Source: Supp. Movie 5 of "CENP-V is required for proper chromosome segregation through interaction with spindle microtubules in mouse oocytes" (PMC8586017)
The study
The authors study CENP-V, a protein first found at mitotic kinetochores, in oocytes of normal and Cenp-V knockout mice, and test the purified protein with microtubules in vitro.

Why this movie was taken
It belongs to the in vitro part; no cells are filmed. Recombinant CENP-V-eGFP, made in insect cells, was added to taxol-stabilised, ATTO 647N-labelled microtubules fixed to a glass surface, in buffer at 25 °C, and imaged by TIRF microscopy. Left: 1 nM CENP-V-eGFP; right: 5 nM. Top row: CENP-V-eGFP channel alone (white). Bottom row: CENP-V-eGFP (cyan) over tubulin (magenta). The tubulin image is a single still taken before the movie, so it cannot change. The printed clock runs from 0.0 to 179.7 s. Recording was at 100 ms per frame; the file seems to hold only about 450 distinct images, so the spacing shown may be longer. Scale bar 5 µm.

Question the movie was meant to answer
How do individual CENP-V-eGFP particles behave relative to the microtubules over about three minutes, at each concentration?

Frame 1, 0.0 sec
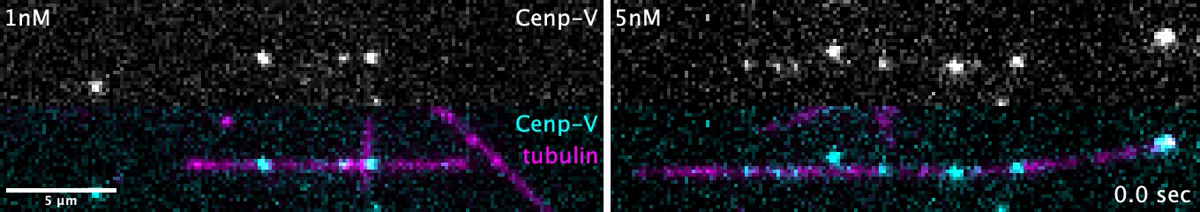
The system is reduced to two components: purified CENP-V-eGFP and microtubules, the hollow αβ-tubulin polymers that form spindles. Taxol locks the lattice against depolymerisation and the filaments are fixed to the glass, so whatever moves should be CENP-V. TIRF excites only a thin layer at the surface, so protein held there stands out as spots, while freely diffusing molecules blur into background. Other microtubule-binding proteins may stay put, detach within seconds, diffuse along the lattice through weak, often electrostatic contacts, or, if they are motors, walk in one direction. The movie tests which of these CENP-V does, and whether a fivefold higher concentration changes it.

CENP-V is already bound at time zero. At 1 nM, about three particles sit on the long microtubule, the rightmost at its crossing with another filament, which could mean CENP-V contacts both or could be chance. At 5 nM, more particles decorate the microtubule, with bare lattice between them. A few spots lie off any visible filament, probably stuck to glass, so not every particle reports microtubule binding. Brightness varies widely, and the brightest particle, far along the 5 nM microtubule, probably contains several CENP-V molecules. One frame cannot separate stationary from mobile particles.

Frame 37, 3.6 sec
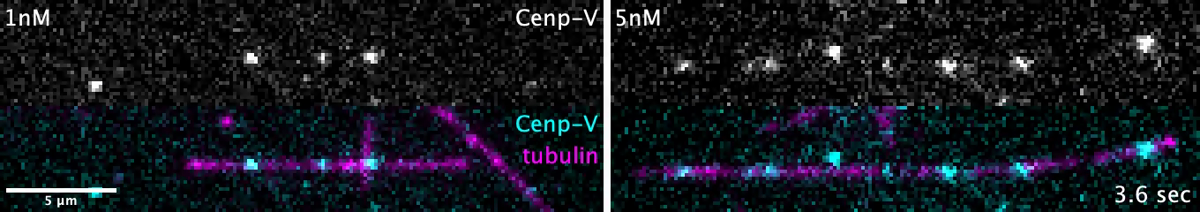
CENP-V is moving along the lattice while still attached. At 1 nM, the two particles left of the crossing shift about 0.5 and 1 µm the same way in 3.6 s, while the crossing particle and the spot off the filaments stay put, which rules out stage drift. At 5 nM, the brightest particle wavers near the microtubule end, then shifts about 1 µm inward, following the filament's slope and uncovering tubulin. Another particle steps outward and back, so at least some movement is reversible.

This suggests one-dimensional diffusion, with weak contacts, perhaps electrostatic, continually breaking and re-forming. CENP-V has no known motor domain, and two particles drifting alike are too few to show directed transport. The brightest particle travels as one unit, consistent with a mobile oligomer or cluster.

A new particle appears on the left part of the 5 nM microtubule by 3.0 s, probably binding from solution. The crossing particle's immobility fits contact with both filaments, but glass could also hold it.

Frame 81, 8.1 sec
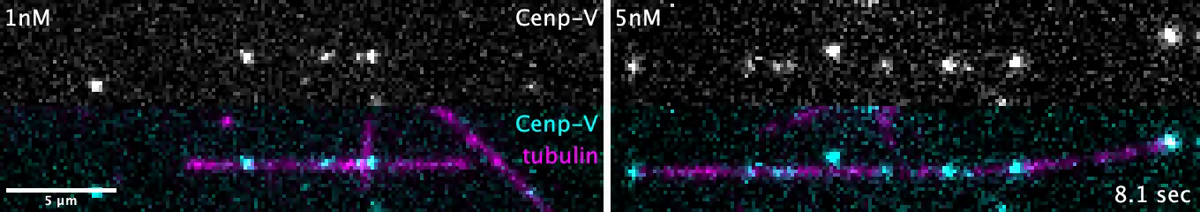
CENP-V keeps wandering along the lattice without a preferred direction, which strengthens the case for one-dimensional diffusion. At 5 nM, the brightest particle slips slightly inward, then reverses and covers about 1.5 µm in uneven steps, including a backward one, to reach the microtubule tip. The leftmost particle moves about 2 µm the other way, fastest at first, to the opposite end. A microtubule has one polarity, so a motor walking toward one end could not explain both paths. Both particles are still attached at the ends, though too recently to show that ends retain CENP-V.

At 1 nM, the particle nearest the crossing approaches it by about 1 µm, until 6.3 s, and then gives most of that back, while the leftmost lattice particle now barely moves, so mobility varies between particles or over time. A dimmer spot becomes resolvable beside the crossing particle; it may have bound there or separated from it. Several 5 nM particles also hold position, perhaps through more contacts with the lattice or with glass.

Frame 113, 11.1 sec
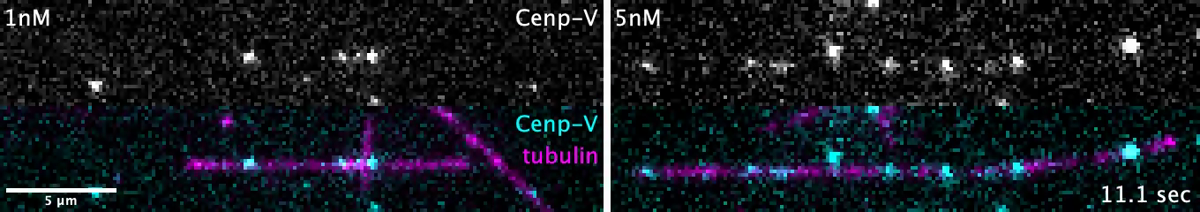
CENP-V reaches a microtubule end and turns back, so this tip acts as a boundary, not a trap. At 5 nM, the brightest particle slips about 0.5 µm inward almost at once and wavers for nearly 2 s. It then moves faster, covering about 1 µm between 10.2 and 10.8 s and exposing the tip again. Uneven steps without loss of attachment fit one-dimensional diffusion. The leftmost particle jitters by about 0.5 µm and remains near the opposite end, so brief retention there is still possible.

At 1 nM, the particle nearest the crossing moves about 0.8 µm toward it, mostly after 9 s, approaching the dimmer spot without visibly merging. The crossing particle and the leftmost lattice particle hold still.

At 5 nM, a dim particle wanders between two brighter, nearly fixed ones. By 10.2 s another particle appears by an upper filament and persists, perhaps bound from solution or arriving from outside the view.

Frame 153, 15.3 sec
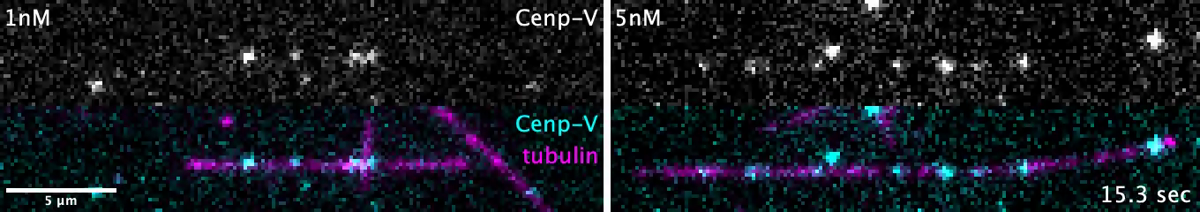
CENP-V reverses direction in both chambers, which is the strongest evidence so far against directed transport. At 5 nM, the leftmost particle leaves the microtubule end where it had lingered and travels about 2.5 µm inward, slowly until 13.2 s and then faster. Neither end therefore traps CENP-V permanently, although retention for several seconds remains possible. The brightest particle turns back toward its tip, covering about 0.6 µm by 12.0 s. It then nearly holds for over 2 s before advancing another 0.3 µm, stopping about 0.8 µm short of the tip.

At 1 nM, the particle that had approached the crossing retreats about 2 µm in bursts, with a pause from 12.6 to 13.8 s, so the approach produced no lasting association. The dimmer spot beside the crossing particle is not fixed either: around 13 to 14 s it shifts about 0.3 to 0.5 µm away from the crossing and stays there. The leftmost lattice particle shifts about 0.4 µm and returns.

The pauses could be chance in a random walk, or brief stronger contacts with tubulin or glass. Since mobile particles appear at both concentrations, diffusion does not seem to require 5 nM CENP-V.

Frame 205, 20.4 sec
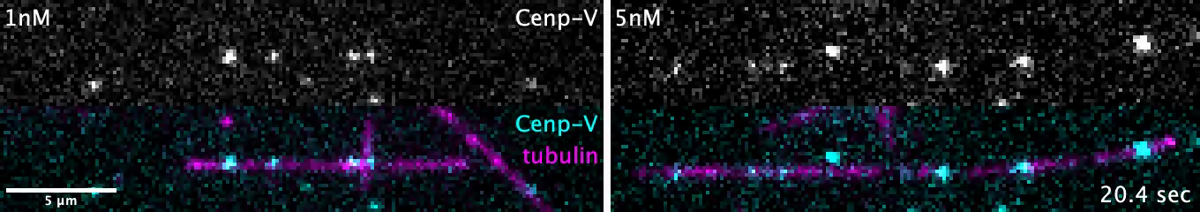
CENP-V continues to diffuse back and forth along the microtubules. At 5 nM, the leftmost particle undoes much of its inward run, moving about 1.5 µm back toward its end within the first second, then wanders over about 1.7 µm. The brightest particle nears its tip again by 17.7 s, then slips about 1 µm inward, mostly in the last second, so the tip again fails to hold it.

At 1 nM, the two lattice particles left of the crossing jitter together, then both move about 0.8 µm outward, mainly between 18.6 and 19.5 s, keeping their spacing near 2 µm. This may be chance. The crossing pair stays fixed, which excludes stage drift but not local filament movement, invisible in a still tubulin image. Their independent motion earlier argues against a rigid link.

The particle by the upper 5 nM filament disappears by 16.8 s, through detachment, bleaching or leaving the view. The dim wanderer approaches its brighter outer neighbour; lasting association is unproven.

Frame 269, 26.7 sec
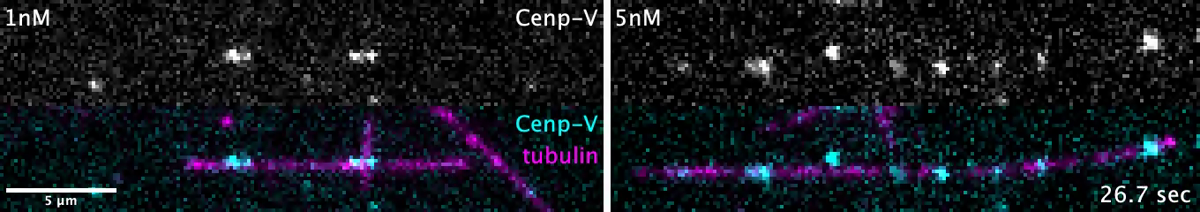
CENP-V particles that share a lattice meet, overlap and can separate again. At 1 nM, the leftmost particle goes about 0.7 µm outward by 22.5 s, then reverses and moves about 0.9 µm inward. Its neighbour meanwhile moves about 1.3 µm outward, fastest after 22.5 s, closing their gap from about 2 to 0.5 µm. These opposing paths show that the matched movement in the last interval came from neither a rigid link nor a sliding filament. The crossing pair stays fixed.

At 5 nM, two particles on the left half of the microtubule draw together and are barely resolvable from 24.6 s, which could be association or chance overlap. Farther along, the dim wanderer and its outer neighbour part: the merged spot dims by 23.7 s, and a faint particle lies almost 2 µm inward by 26.7 s. That encounter was probably transient. The neighbour, earlier called nearly fixed, has shifted about 0.8 µm outward, so its immobility was temporary. The brightest particle moves about 0.4 µm tipward, then stays almost still short of the end.

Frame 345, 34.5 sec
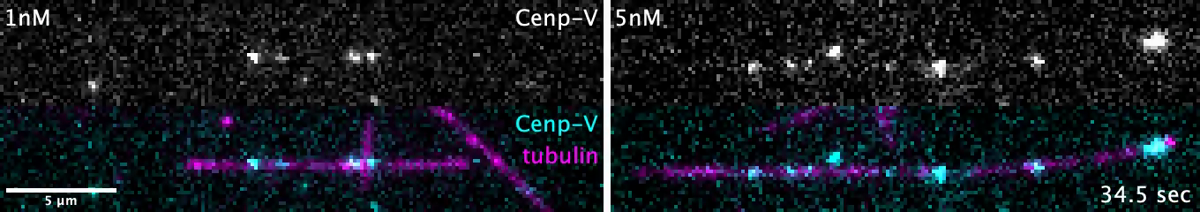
CENP-V particles separate again after meeting, so most close approaches so far look like encounters rather than lasting assembly. At 1 nM, the close pair parts to about 1.2 µm by 28.2 s, nearly merges at 30.6 s, then separates to about 1.7 µm by 33.0 s. The brighter particle shifts about 0.9 µm toward the crossing, then holds still, while the dimmer one goes farther and partly returns. The crossing pair stays fixed.

At 5 nM, the overlapping left-hand pair is resolved again by 28.2 s. A dim particle from nearer the microtubule end travels about 2 µm inward by 29.4 s and joins this group. By 33.0 s, two dim particles lie beyond a nearly stationary one. Overlap hides their identities, so they may have passed or kept their order.

The brightest particle briefly splits into two peaks about 1 µm apart at 29.4 s, then becomes compact again by 31.8 s. It may therefore be two particles that separate and re-meet, rather than the single unit assumed earlier, although a fast step blurred within one image could look similar.

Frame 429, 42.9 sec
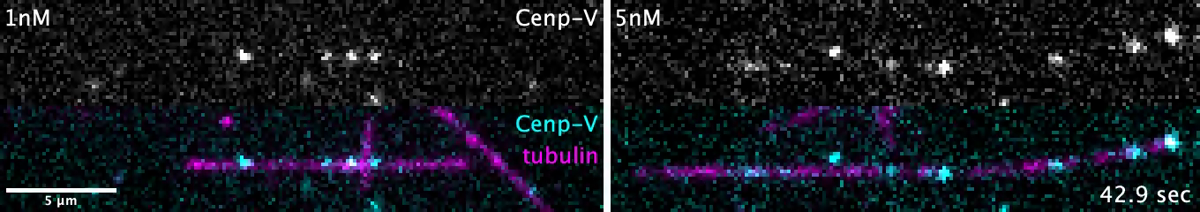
CENP-V particles that overlapped at the 5 nM microtubule end come apart. The bright spot is already elongated, resolves into two by 37.2 s about 1.4 µm apart, and stays split for nearly 6 s, narrowing to about 0.6 µm near 41 s and widening again: the dimmer one remains inward, while the brighter one wavers near the tip and ends on it. This persistent split rules out the blurred fast step and corrects the earlier single-unit reading, though it cannot separate chance overlap from a weak complex coming apart.

At 1 nM, the dimmer mobile particle jitters until 39.9 s, then travels about 1.7 µm toward the crossing in 3 s as its brighter neighbour drifts slightly outward. The crossing pair stays fixed. Their widening gap supports independent diffusion.

Elsewhere at 5 nM, the next particle inward from the tip jumps about 0.8 µm tipward by 37.2 s, then nearly halts. The dim wanderer runs inward and reaches the bright mid-lattice particle by about 36 s. From 40 s a similarly dim particle lies on that particle's other side, while the bright one barely moves. The wanderer has probably got past it, perhaps on another protofilament, though overlap hides identities.

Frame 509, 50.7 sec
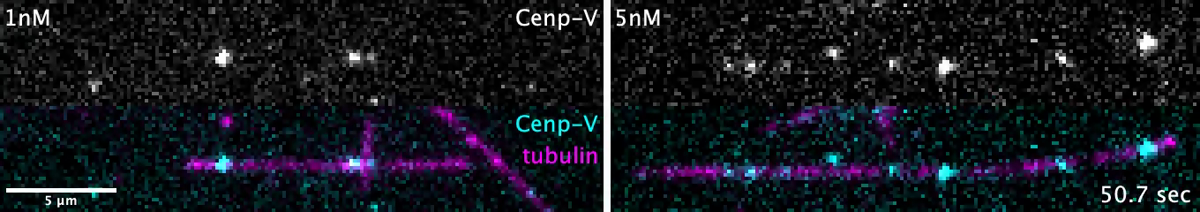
CENP-V particles near the 5 nM microtubule tip come back together after their long split. The brighter one stays on or near the tip until 48.0 s, while the dimmer one drifts inward to about 2.1 µm from it by 46.5 s and then turns tipward. The brighter one moves about 0.7 µm inward by 49.5 s and a little farther, uncovering the tip and forming one compact spot with its neighbour by 50.7 s. It therefore spent several seconds at the tip without being trapped. The reunion fits repeated encounters of confined diffusers, though weak attraction is possible.

Mid-lattice, the dim particle inward of the bright one shuttles over about 1.5 µm between it and the next particle, then rejoins the bright one near 49 s. The left-hand 5 nM particles also overlap and resolve repeatedly, ending about 1 µm apart.

At 1 nM, the brighter mobile particle travels about 1 µm outward, mostly from 44.1 to 46.8 s, then stalls. The dimmer one jitters, then after 48.0 s moves toward the crossing and becomes unresolvable from the inner crossing particle. This is the first such overlap there; whether it is binding or chance depends on whether they separate.

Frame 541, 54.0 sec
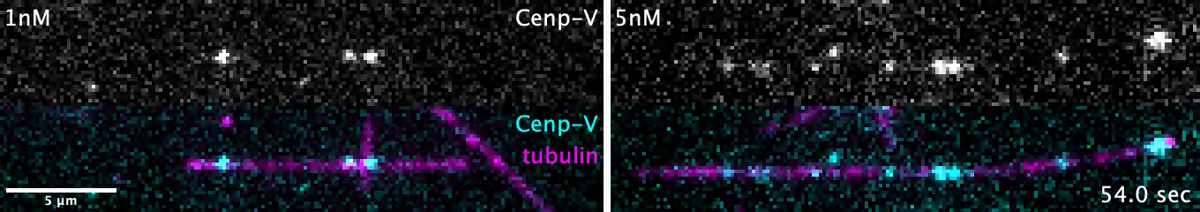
CENP-V keeps regrouping along the lattice, with encounters that last only seconds. Near the 5 nM microtubule tip, the reunited pair stays compact and nearly still until 52.5 s, splits into two peaks about 0.7 µm apart at 53.4 s, then partly merges again about 0.6 µm nearer the tip. So the reunion was not tight binding, although weak attraction remains possible. The left-hand pair nearly merges at 51.9 s, then parts by about 1 µm or more. At 53.9 s the stationary member abruptly loses about a third of its signal and leaves a broader, dimmer one, as if one eGFP-bearing unit bleached or detached.

The bright mid-lattice particle gains a dim companion on its tipward side by 51.3 s and ends as two comparable spots about 0.7 µm apart. A dim particle had merged with it from the inward side about 2 s earlier, so passage is likely, though separation of its own units is possible.

One immobile 5 nM spot lies about 0.6 µm beside the lattice, so glass probably holds it.

At 1 nM, signal shifts from the inner spot to the crossing spot, as expected if the mobile particle crossed the inner one's position without being held, though overlap hides which particle moved. The brighter outer particle stays still.

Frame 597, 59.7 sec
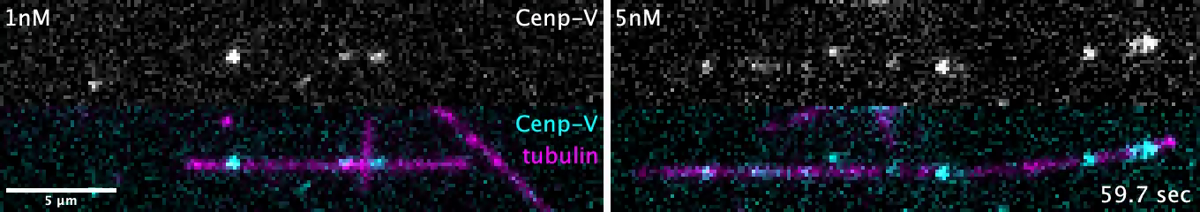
CENP-V particles keep wandering, and a particle now appears beyond the 1 nM crossing. Signal stretches past the crossing spot by 56.7 s, and at 57.6 s a separate peak lies about 0.6 µm beyond its earlier position. It then falls back slightly, while the inner spot stays put and the crossing signal weakens. The mobile particle may have passed the intersection, or the crossing particle may itself have shifted. So the crossing is not clearly a barrier or a permanent anchor, though overlap hides identities. The brighter outer particle moves about 0.5 µm toward the crossing.

At 5 nM, the mid-lattice companion overlaps its bright neighbour, separates by about 1.7 µm at 56.7 s, then comes nearer and swings out again by 58.8 s. Its neighbour barely moves, which argues against a stable complex. The tip group becomes compact, then elongates inward by 59.7 s, uncovering more of the tip. The next particle advances about 1.2 µm toward it with one backward step, while the leftmost ends about 1 µm outward. These opposing paths again favour diffusion.

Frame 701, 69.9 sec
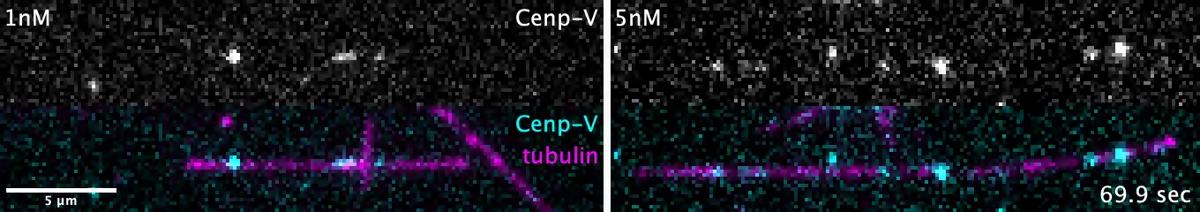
CENP-V particles keep meeting and parting without leaving the lattice, with one exception. Near the 5 nM tip, the pair is compact at 61.2 s, splits by about 1.5 µm at 63.0 s, closes, then reopens to just over 1 µm by 66.6 s. The brighter particle now lies inward and the dimmer tipward, the reverse of the earlier split. They may have passed on different protofilaments or exchanged molecules, but overlap hides which. Near 69 s the dimmer one vanishes while still about 1 µm from its neighbour, and the pair's summed signal falls, so it detached or bleached rather than merged. The next particle inward slips back about 0.9 µm by about 65 s, then returns. The bright mid-lattice particle only jitters. Its tipward companion is last seen at about 60 s, and a dim particle shows briefly about 1 µm on its other side from 63 to 65 s, which could be another passage.

At 1 nM, three peaks flank and occupy the crossing at 63.0 s. The middle signal then apparently joins the inner spot, which brightens by 64.8 s and stretches outward by 69.9 s. The intersection is left without a clear spot, although a faint one remains about 0.5 µm beyond it, so contact with two filaments does not hold CENP-V permanently. The brighter outer particle barely moves.

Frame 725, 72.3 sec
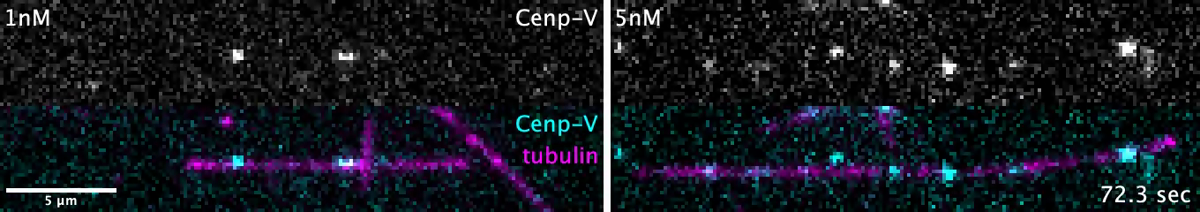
CENP-V particles go on meeting, and one more drops out of sight near the 5 nM tip. The bright particle there and its inward neighbour close from about 1.3 to 0.7 µm by 70.5 s and reopen to roughly 1 µm at 71.1 s. The neighbour is then missing from 71.7 s. The bright particle does not brighten and the summed signal of the two falls, so the neighbour probably detached or bleached rather than joined it, although the brightest signal is partly clipped on display. A faint particle also becomes visible by 70.5 s about 3 µm tipward of the bright mid-lattice particle, on lattice that had looked bare there.

The bright mid-lattice particle makes a small tipward step of about 0.3 µm by 71.7 s. Still smaller final displacements, shared with the off-lattice spot, could be drift.

At 1 nM, the inner group beside the crossing becomes compact at 71.1 s, stretches again by 71.7 s, then largely re-closes. This fits at least two particles jittering within about half a micrometre. The faint particle beyond the crossing stays put, so no passage is seen, and the outer one barely moves.

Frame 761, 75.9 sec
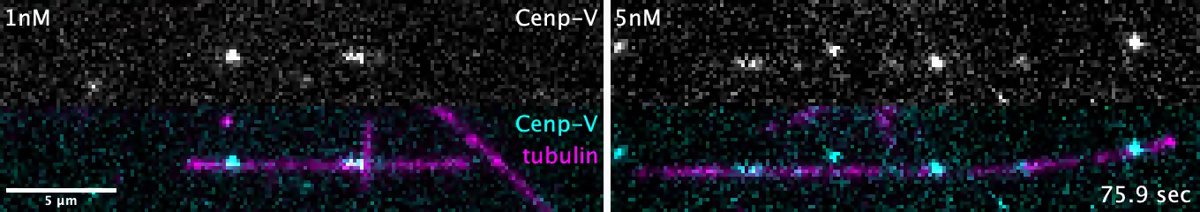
CENP-V keeps moving both ways along the lattice, and the bright particle near the 5 nM tip makes another advance and retreat. It moves about 1 µm tipward in small steps until 74.7 s, stops short of the end, then slips back about 0.5 µm. Its former inward neighbour has not re-emerged in over 4 s, as expected if it detached or bleached.

On the left half, a dim particle first edges outward, then runs about 2 µm inward from 73.5 s and ends within about 0.5 µm of another. The bright mid-lattice particle drifts about 0.4 µm inward. The dim particle about 2 µm on its inward side flickers in brightness but stays in place, while a fainter one 3 to 4 µm on its tipward side wanders. Off-lattice spots stay put, so this is not stage drift.

At 1 nM, the inner group is compact from 72.9 s, edges toward the crossing, and resolves into two peaks about 0.5 µm apart by 75.9 s, so it still holds separable particles. The outer particle barely moves. New faint off-filament spots in both chambers probably reflect CENP-V sticking to glass.

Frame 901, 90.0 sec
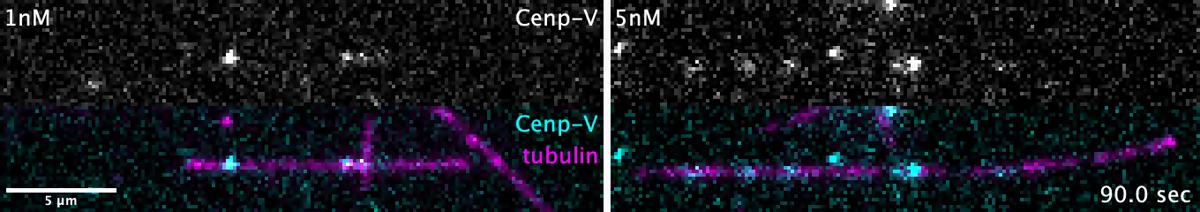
CENP-V can let go of the microtubule: at 5 nM the bright particle near the tip is seen at 77.4 s and gone 0.3 s later, and its stretch of lattice stays empty. The other bright particles persist, so focus loss is unlikely. Losing a probably multi-molecule particle this abruptly favours detachment as a unit over bleaching, though neither is proven. It was last seen more than 1 µm short of the tip, so this was probably not a run off the end. The faint particle between the two regions was already moving before this loss, so it is no remnant: it wanders about 2.5 µm tipward by 80.7 s, then comes back, dropping out of some images.

The bright mid-lattice particle, which had mostly jittered, moves about 0.5 µm tipward, then about 1.6 µm inward, mostly after 83 s, and ends beside a dimmer particle. On the left half, CENP-V resolves into two spots nearly 2 µm apart, and signal accumulates on an upper filament.

At 1 nM, one inner particle wanders about 1.2 µm outward by 80.7 s and is back by about 84 s. Signal then reappears on its neighbour's crossing side, suggesting passage or exchanged identities.

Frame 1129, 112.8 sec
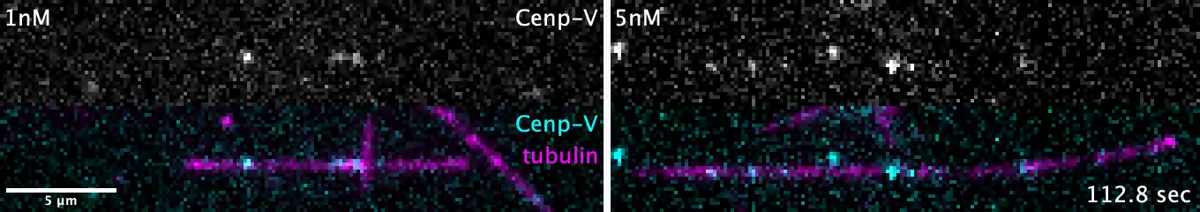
CENP-V keeps diffusing, and the particles differ clearly in mobility. At 5 nM, a faint particle on the outer lattice shows the longest excursion here: more than 3 µm tipward from 97.5 to 105.3 s, then about 2 µm back, along a nearly continuous path. That shows a real mobile particle rather than flicker in the region the bright one vacated. Fewer CENP-V molecules, and so fewer tubulin contacts, might explain its freer movement. It turns back without reaching the tip.

The bright mid-lattice particle ends its inward run at a dim neighbour, and they form one spot by about 93 s, then split again by 105.3 s and stay about 0.7 µm apart, so even an overlap of roughly 10 s need not mean stable binding. The upper-filament accumulation dims after 101.4 s and falls to background by about 107 s, through detachment, bleaching or leaving the view.

At 1 nM, the long-stalled outer particle moves about 0.8 µm toward the crossing by 105.3 s, partly retreats, then returns, so its stall was temporary. The inner group ends as two spots. The faint particle just beyond the crossing is lost in the noise of some single images but holds its place and mean brightness, so it is probably anchored there.

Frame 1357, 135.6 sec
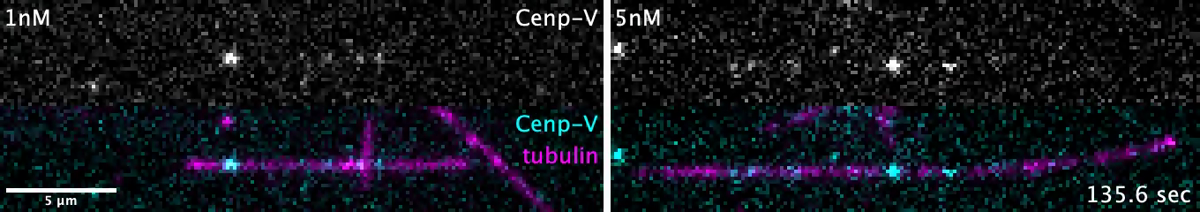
CENP-V continues its unbiased diffusion. At 5 nM, the faint particle on the outer lattice keeps running back: it is about 1 µm further inward by 116.7 s and about 3 µm inward by 124.2 s, and its path leads to the compact particle there at 135.6 s. The bright mid-lattice particle shifts only about 0.4 µm and returns, while its dim neighbour closes on it from about 0.9 µm until the two largely overlap, so mobility still differs between particles.

CENP-V also binds too briefly to diffuse far. At 130.2 s a bright particle appears on the otherwise empty outer lattice, is seen about half a micrometre further inward 0.3 s later, and is gone by 130.8 s. It lies on the filament, so it is probably a sub-second encounter with tubulin. A spot about 1 µm off the lattice lasts a single image at 120.3 s, probably a glass contact or a particle drifting through. The immobile spot beside the lattice flickers from image to image without a lasting loss, so one dim image cannot be read as detachment.

At 1 nM, the outer particle moves about 0.5 µm outward by 116.7 s, then mostly jitters. The inner group compacts, stretches again and dims. The faint particle beyond the crossing stays where it was.

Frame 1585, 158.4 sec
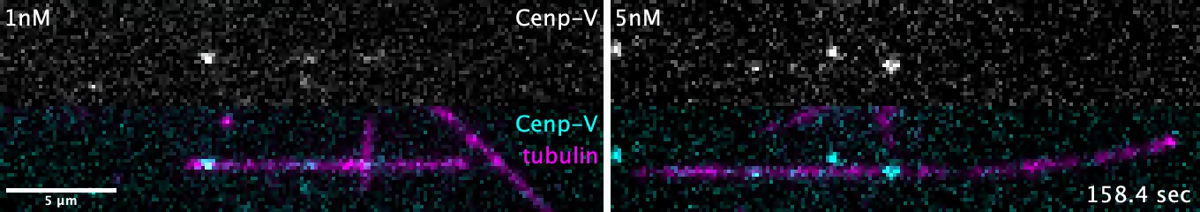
CENP-V still moves along the lattice in uneven bouts. At 1 nM, the long-lived outer particle edges slightly toward the crossing by 143.1 s, then moves about 1.2 µm outward by 154.5 s and stalls roughly 1 µm short of the microtubule end. Reversal, run and pause without detachment fit diffusion. The faint inner particles spread out: two stray 2 to 4 µm outward from the crossing, and a third reaches the anchored one beyond it near 145 s.

At 5 nM, the faint mobile particle approaches the bright mid-lattice one in steps and meets it near 146 s. From about 148.5 s a similarly faint particle leaves the other side and covers about 3.5 µm in 5 s, while the bright one only jitters. The simplest reading is that the faint particle passed the bright one, probably on other protofilaments, though an exchange during the overlap would look the same. Either way the bright particle did not block traffic, and the outer lattice is left bare.

On the left half, the mobile particle leaves its nearly stationary partner and drifts about 2 µm outward, becoming faint. The immobile spot beside the lattice keeps flickering in place, as eGFP blinking or small height changes in the TIRF field could produce.

